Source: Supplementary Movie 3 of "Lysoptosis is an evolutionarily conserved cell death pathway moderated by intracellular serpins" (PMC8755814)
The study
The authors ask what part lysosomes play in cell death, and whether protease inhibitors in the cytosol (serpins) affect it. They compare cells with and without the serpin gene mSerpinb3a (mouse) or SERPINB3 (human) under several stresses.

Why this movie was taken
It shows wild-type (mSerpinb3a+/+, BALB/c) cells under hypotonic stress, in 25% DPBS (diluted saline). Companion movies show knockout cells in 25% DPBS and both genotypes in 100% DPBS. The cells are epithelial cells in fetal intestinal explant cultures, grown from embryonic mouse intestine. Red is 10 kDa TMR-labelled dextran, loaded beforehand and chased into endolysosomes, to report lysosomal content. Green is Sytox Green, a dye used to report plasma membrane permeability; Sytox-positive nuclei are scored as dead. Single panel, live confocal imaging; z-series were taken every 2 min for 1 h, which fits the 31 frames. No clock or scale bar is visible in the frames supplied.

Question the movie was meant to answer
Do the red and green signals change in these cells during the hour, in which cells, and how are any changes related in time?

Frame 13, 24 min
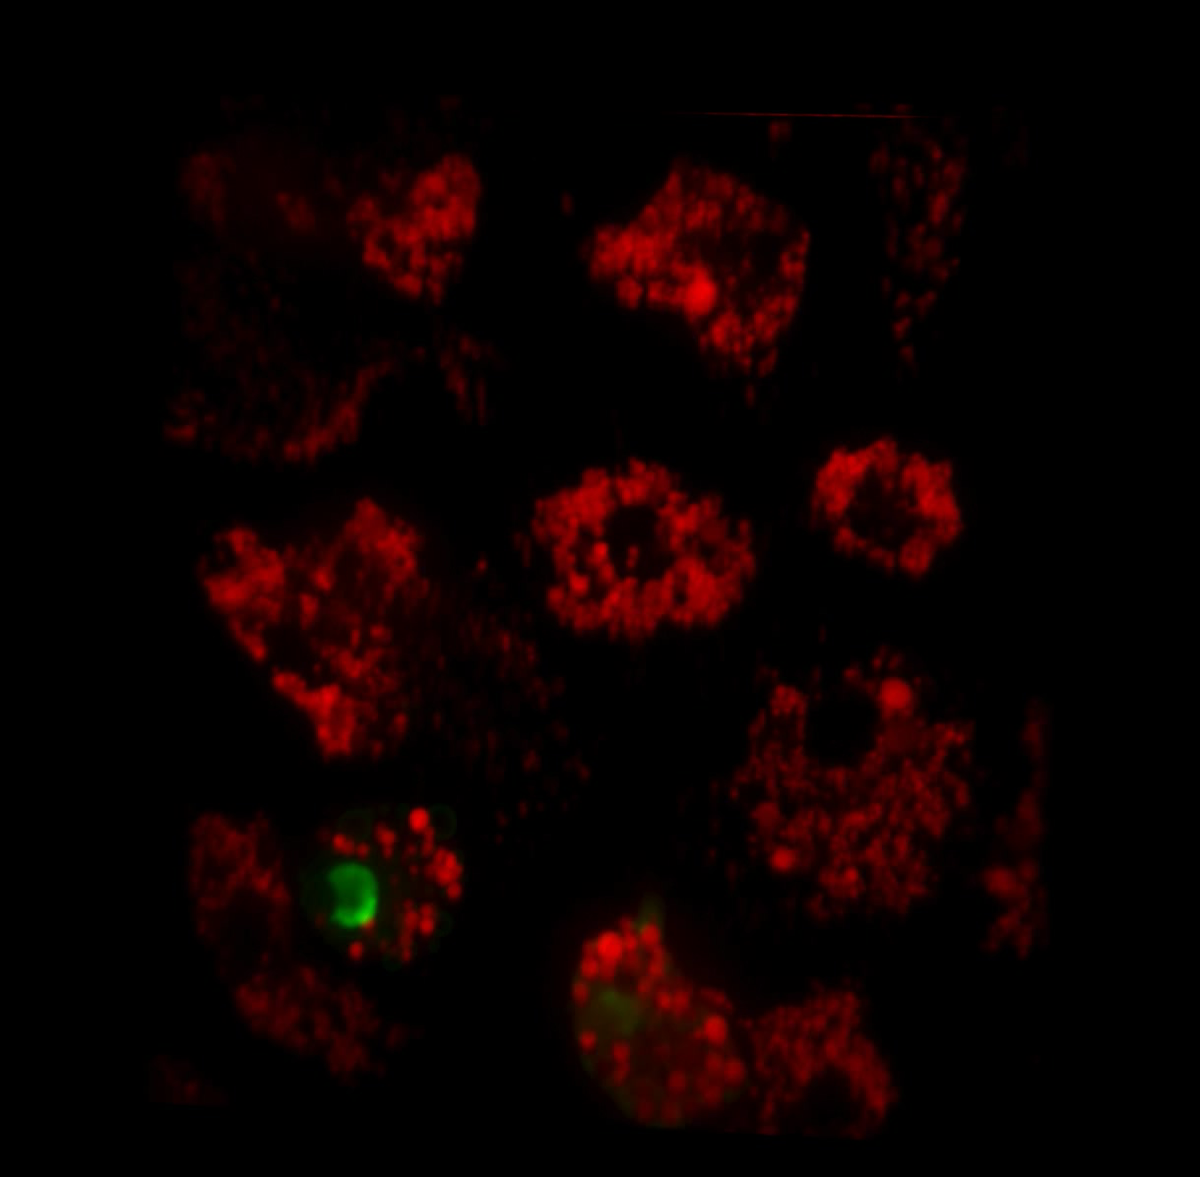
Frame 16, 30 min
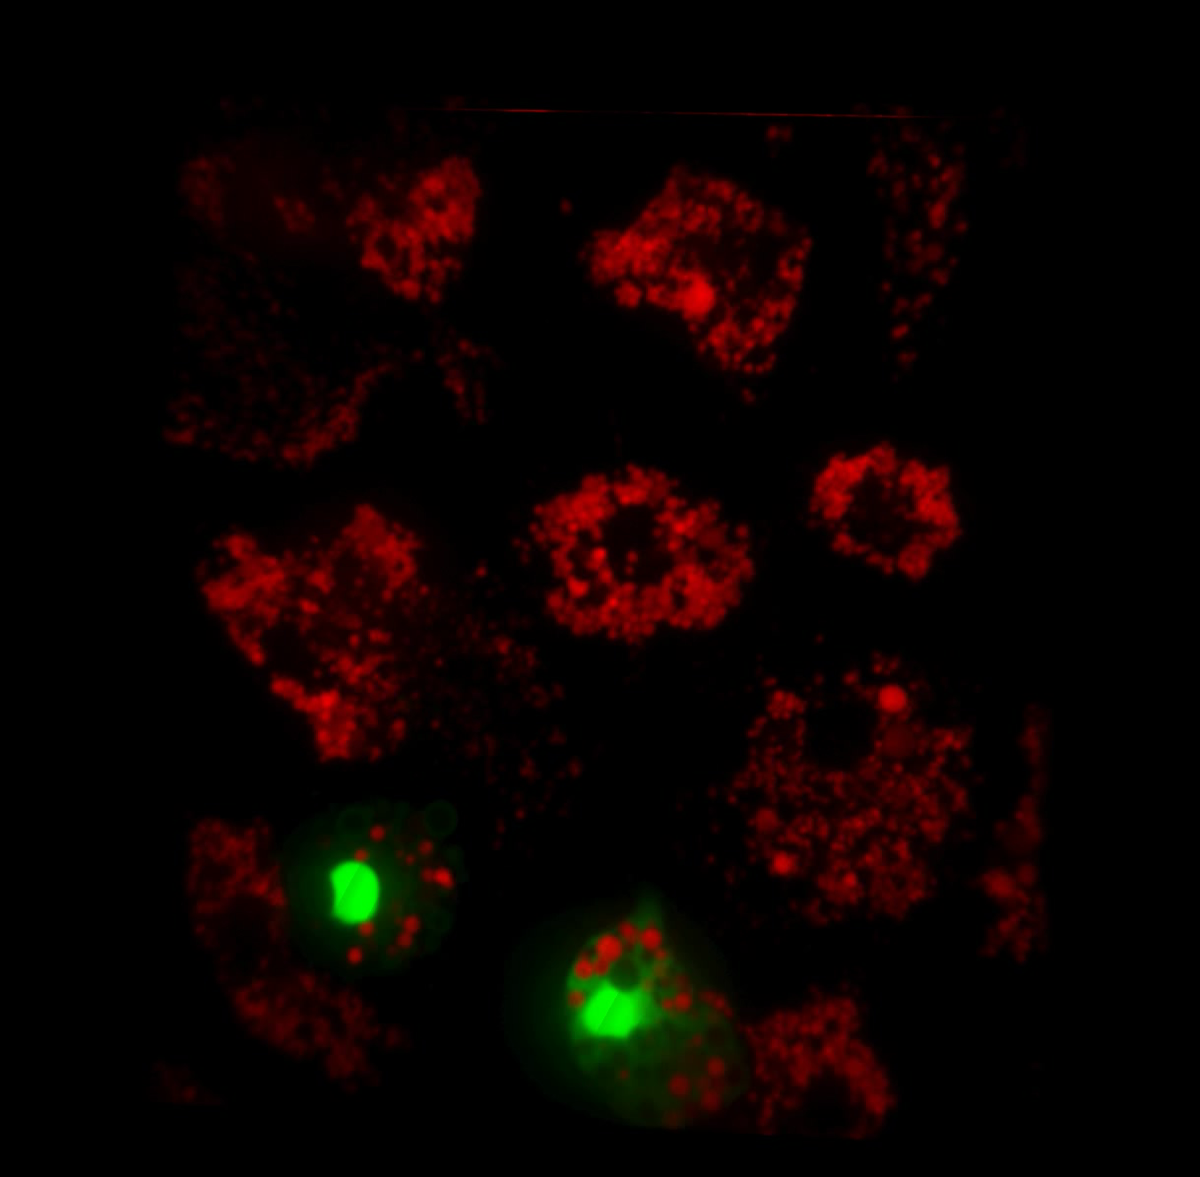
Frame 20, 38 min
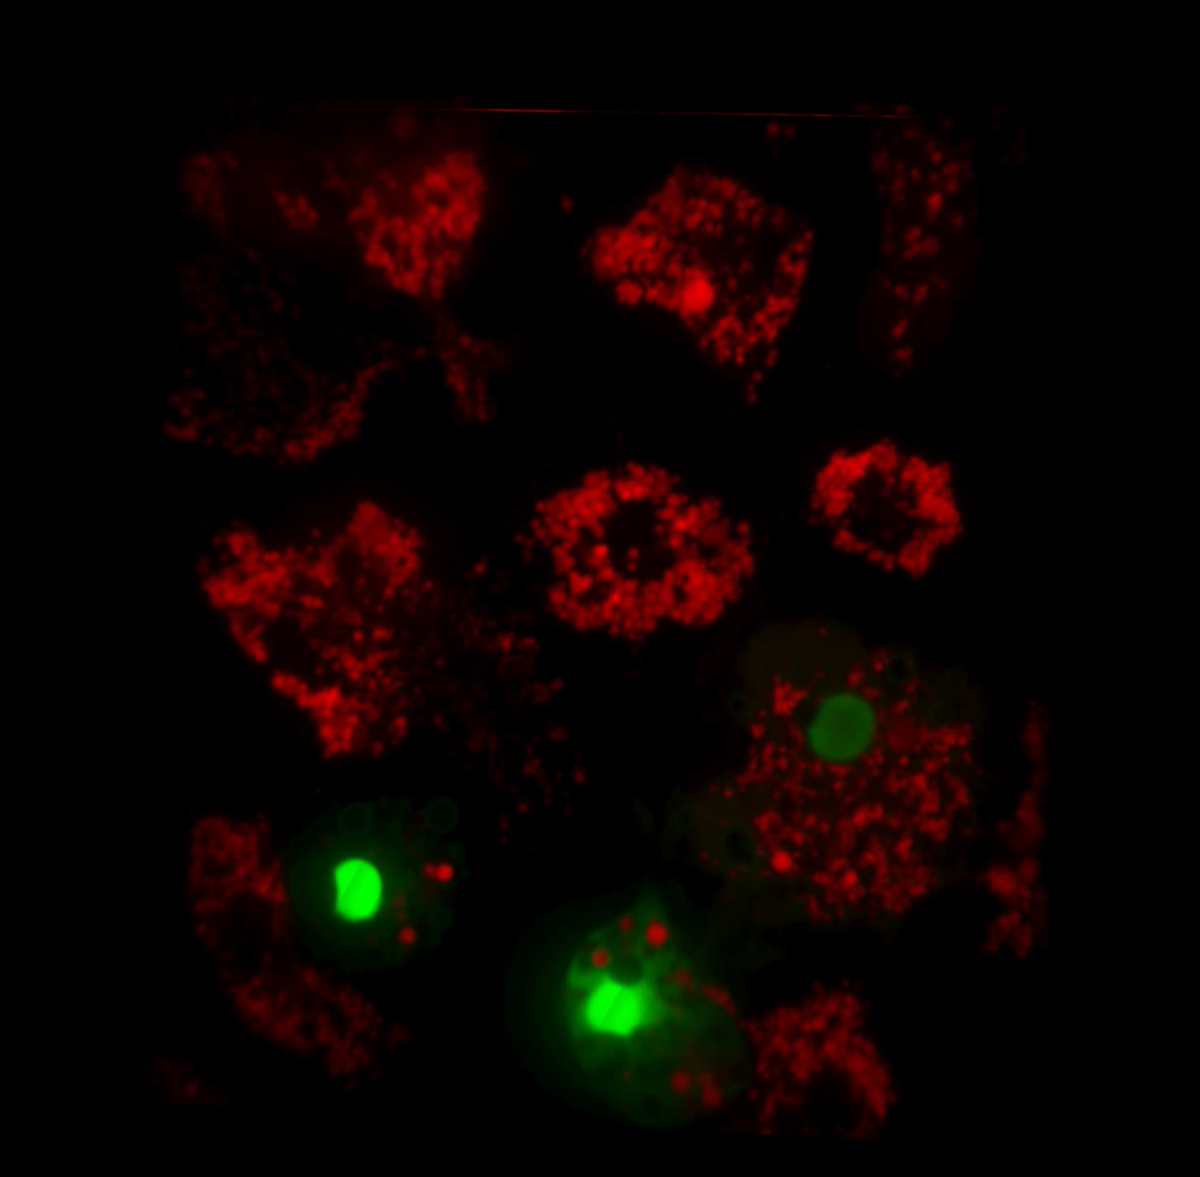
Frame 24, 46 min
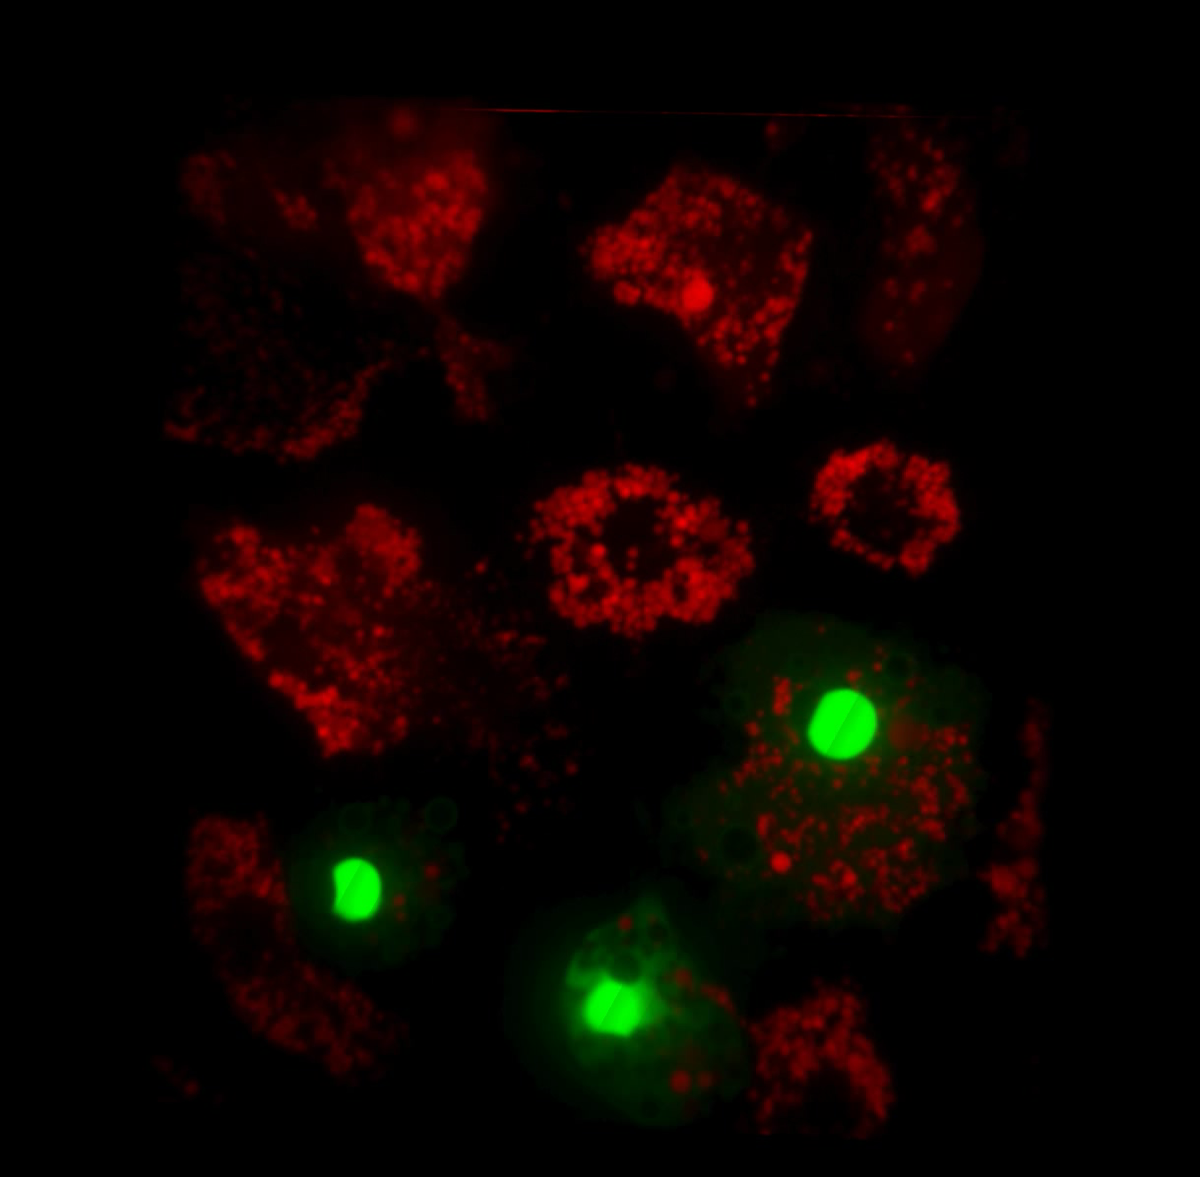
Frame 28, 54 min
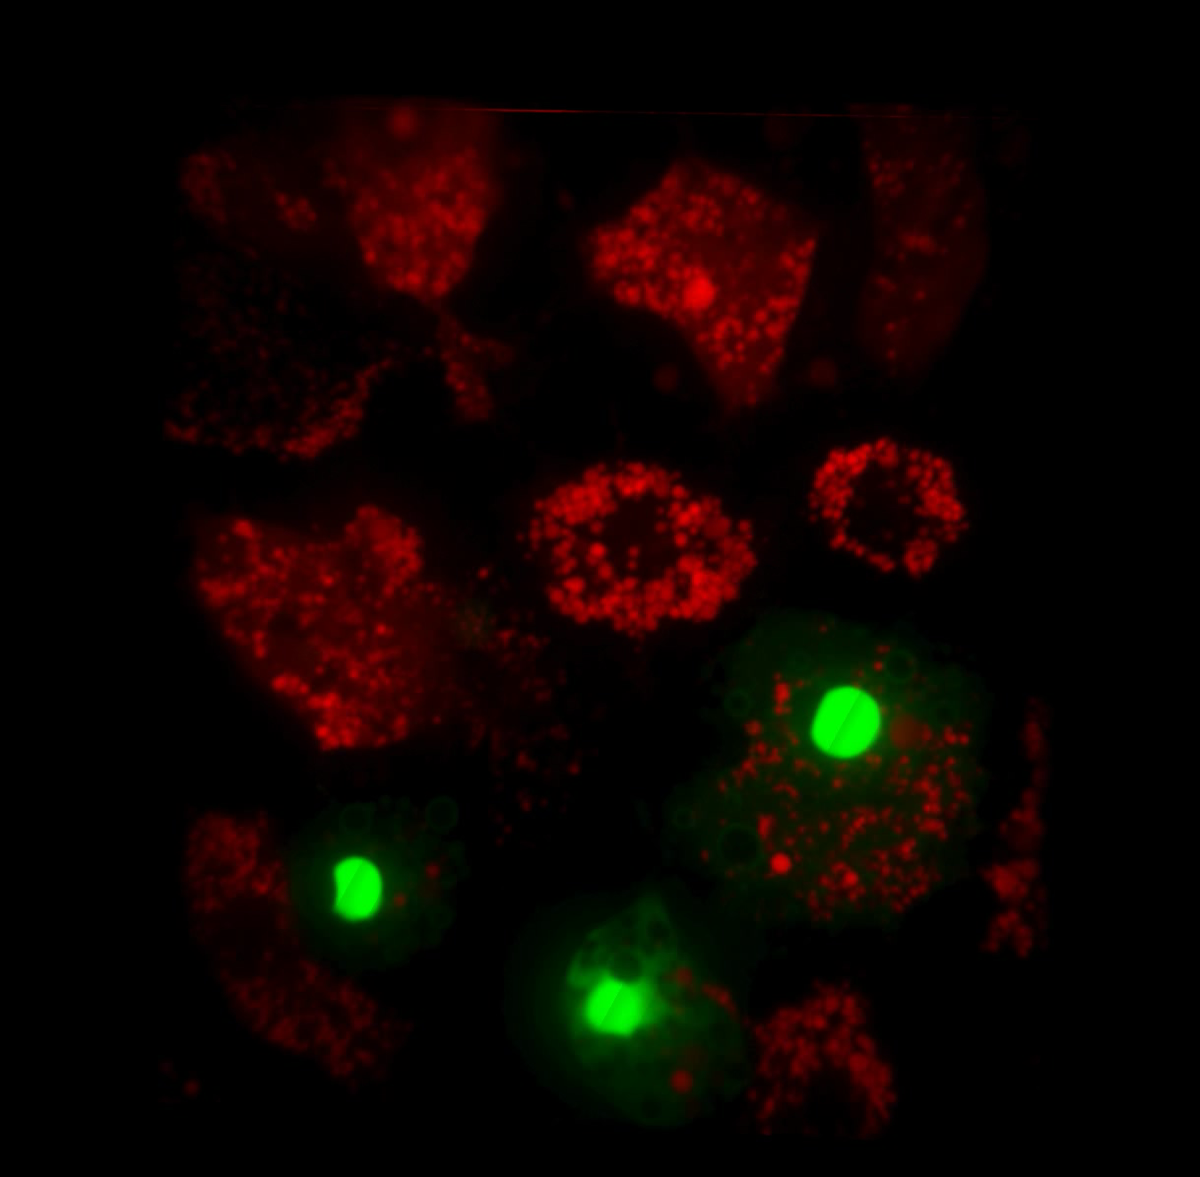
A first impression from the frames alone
Plasma membrane breach appears size-selective for several minutes before opening fully. Seen: Sytox is faintly nuclear at 34 min and rises slowly to 38 min while diffuse dextran in the nucleus and periphery is still retained or rising; then Sytox climbs steeply from 38 to 42 min as the diffuse dextran drains. Established: Sytox Green is far smaller than 10 kDa dextran. Inference: a small pore first, then a wide breach, as opposed to one tear. A regulated pore (gasdermin or channel-like) followed by NINJ1-type rupture would give this, but so would a small tear that enlarges. The two signals together act as a built-in pore sizer.

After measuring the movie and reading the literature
Dying cells leak slowly before leaking fast
In 14 of 15 dying cell nuclei a small DNA dye seeped in faintly before flooding in, so the leak seems to grow, but loss of a larger marker beside the nucleus gave no sign that the first leak was a small size-selective pore.

Stated first: no test possible on these movies shows that the first leak is size-selective, and the one I could run outside the nucleus did not support it.

Question. When these cells die in diluted saline, does the plasma membrane first open a pore too small for 10 kDa dextran?

What is seen. In the lower-right cell, nuclear Sytox creeps from 0.5 to 15.5 between 32 and 36 min, then climbs to 60, 153 and 241. Dextran freed into the cytosol rises over the same early minutes, peaks at 38 min, is still 10.0 in the lamella at 40 min, then falls to 3.4 by 48 min. The reader's description is right in outline.

Does it repeat? Of 15 scored nuclei (3 wild-type, 12 knockout), 14 show at least one faint Sytox frame and 14 show Sytox gain rising over three intervals; only 7 have two or more faint frames. In full-strength saline no Sytox uptake was seen in either movie. Free cytosolic dextran is not enough to bring Sytox in: one wild-type cell gains it for half an hour without green.

What it means. The leak most likely grows. To ask about size, I compared dextran loss with Sytox gained. Inside nuclei the early loss is far below a size-blind prediction (0.04 vs 0.23, 13 of 13). In the cytoplasm beside the nucleus it is not: 0.17 vs 0.14, n=10, and none of six ring definitions gives a significant lag (p 0.10-0.85; two lean towards one). Results depend on the unknown display gamma: the nuclear lag is gone at 1.5, where the ring shows more early loss than predicted. Nuclear red is suspect, because red is low under bright green. In the lower-right cell, total red rises from 34 to 38 min, so supply outrunning loss, the reader's own refuter, is not excluded.

Untested. Hole growth against hole number, Sytox charge, gasdermin and NINJ1. In Fig. 2, end-point knockout death is insensitive to a caspase-3/7 inhibitor, which makes a caspase-3-driven gasdermin E route less likely there (inference).

Source and literature. The paper reports only the order of lysosomal loss and Sytox uptake, and its authors say cell-level quantification of the two leaks was not achieved. Hypotonic NINJ1-dependent permeabilisation is known, as is a proposed small-lesion-then-rupture sequence in ferroptosis; in secondary necrosis dextran can enter before the dye stains. What is left is a new setting for graded lytic leakage.

What would settle it. Raw two-channel data sampled in seconds, with extracellular dextrans of several sizes.

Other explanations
1. True size-selective first stage, then rupture; about 15%. For: nuclear lag in 13 of 13 nuclei; Sytox with under 5% net dextran loss through two faint frames in knockout nuclei 9 and 16. Against: 0 of 6 ring measurements significant; nuclear red low under bright green; lag not robust to gamma.
2. Charge rather than size; about 10%. Trivalent Sytox could be drawn in by remaining membrane potential; neutral dextran would not. Established chemistry, untested here.
3. Breach caught seconds before the z-stack; about 12%. Explains the 7 of 15 nuclei with only one faint frame (e.g. knockout 5, 6, 13), not the 7 of 15 with two or three.
4. Sytox delivered from leaking lysosomes; about 3%. Against: the upper-right strip cell's free dextran rises from 1 to 29 between 28 and 60 min with smoothed green never above 3.3, and several nuclei sit in free dextran for 20-40 min without Sytox.
5. Imaging artefact as the whole account; about 5%. It may explain much of the abrupt nuclear drain, but not the Sytox ramp. Red-to-green bleed is excluded: green maximum is 17 or less while red granules exceed 230.

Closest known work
Nearest: PMC10657445 (opened). Hypotonic shock alone (360 to 76 mOsm) causes NINJ1 oligomerisation and NINJ1-dependent permeabilisation in mouse fibroblasts; in secondary necrosis NINJ1 loss blocks LDH release but not Sytox entry. Same: hypotonic stress, Sytox, leak split by size. Left as new here: only the single-cell record of a graded Sytox ramp in hypotonic intestinal epithelial cells, with lysosome-derived dextran in the same cell.
PMC10987646 (opened): proposes for ferroptosis that NINJ1 lesions first admit only small molecules, then rupture; 3 kDa dextran release. Differs: trigger, cells.
PMC8167089 (opened): nanometre pores before bursting in ferroptosis. Differs: inferred from osmoprotectants.
PMC8720079 (opened): gradual permeabilisation in GSDME secondary necrosis; 10 kDa dextran can enter before SYTOX Blue staining, and significant efflux occurs only in SYTOX-positive cells. Dye signal and pore size are not simply ordered.
PMC6294780 (search listing only): single-cell pyroptosis events before rupture.
Searches 22-24, 30-32, 36 listed no dye-versus-dextran sizing in hypotonic or lysoptotic death.

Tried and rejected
Automatic nuclear detection found too few nuclei; replaced. Retention in the lower-right cell as a pore sizer: rejected because total red rises there. Binned nuclear dextran loss per unit Sytox looked strongly size-selective (0.002 early vs 0.013-0.015 later); not accepted after the ring and gamma tests. Ring result re-tested with six definitions and without the outlier: no significant lag, though two lean that way. A stricter acceleration test (second gain over three times the first) was met by 12 of 15, but failed by the lower-right cell itself (9.1 vs 5.6), whose steep rise comes one interval later. Lysosomal delivery of Sytox: rejected. First coordinates for the strip cell missed it; corrected.

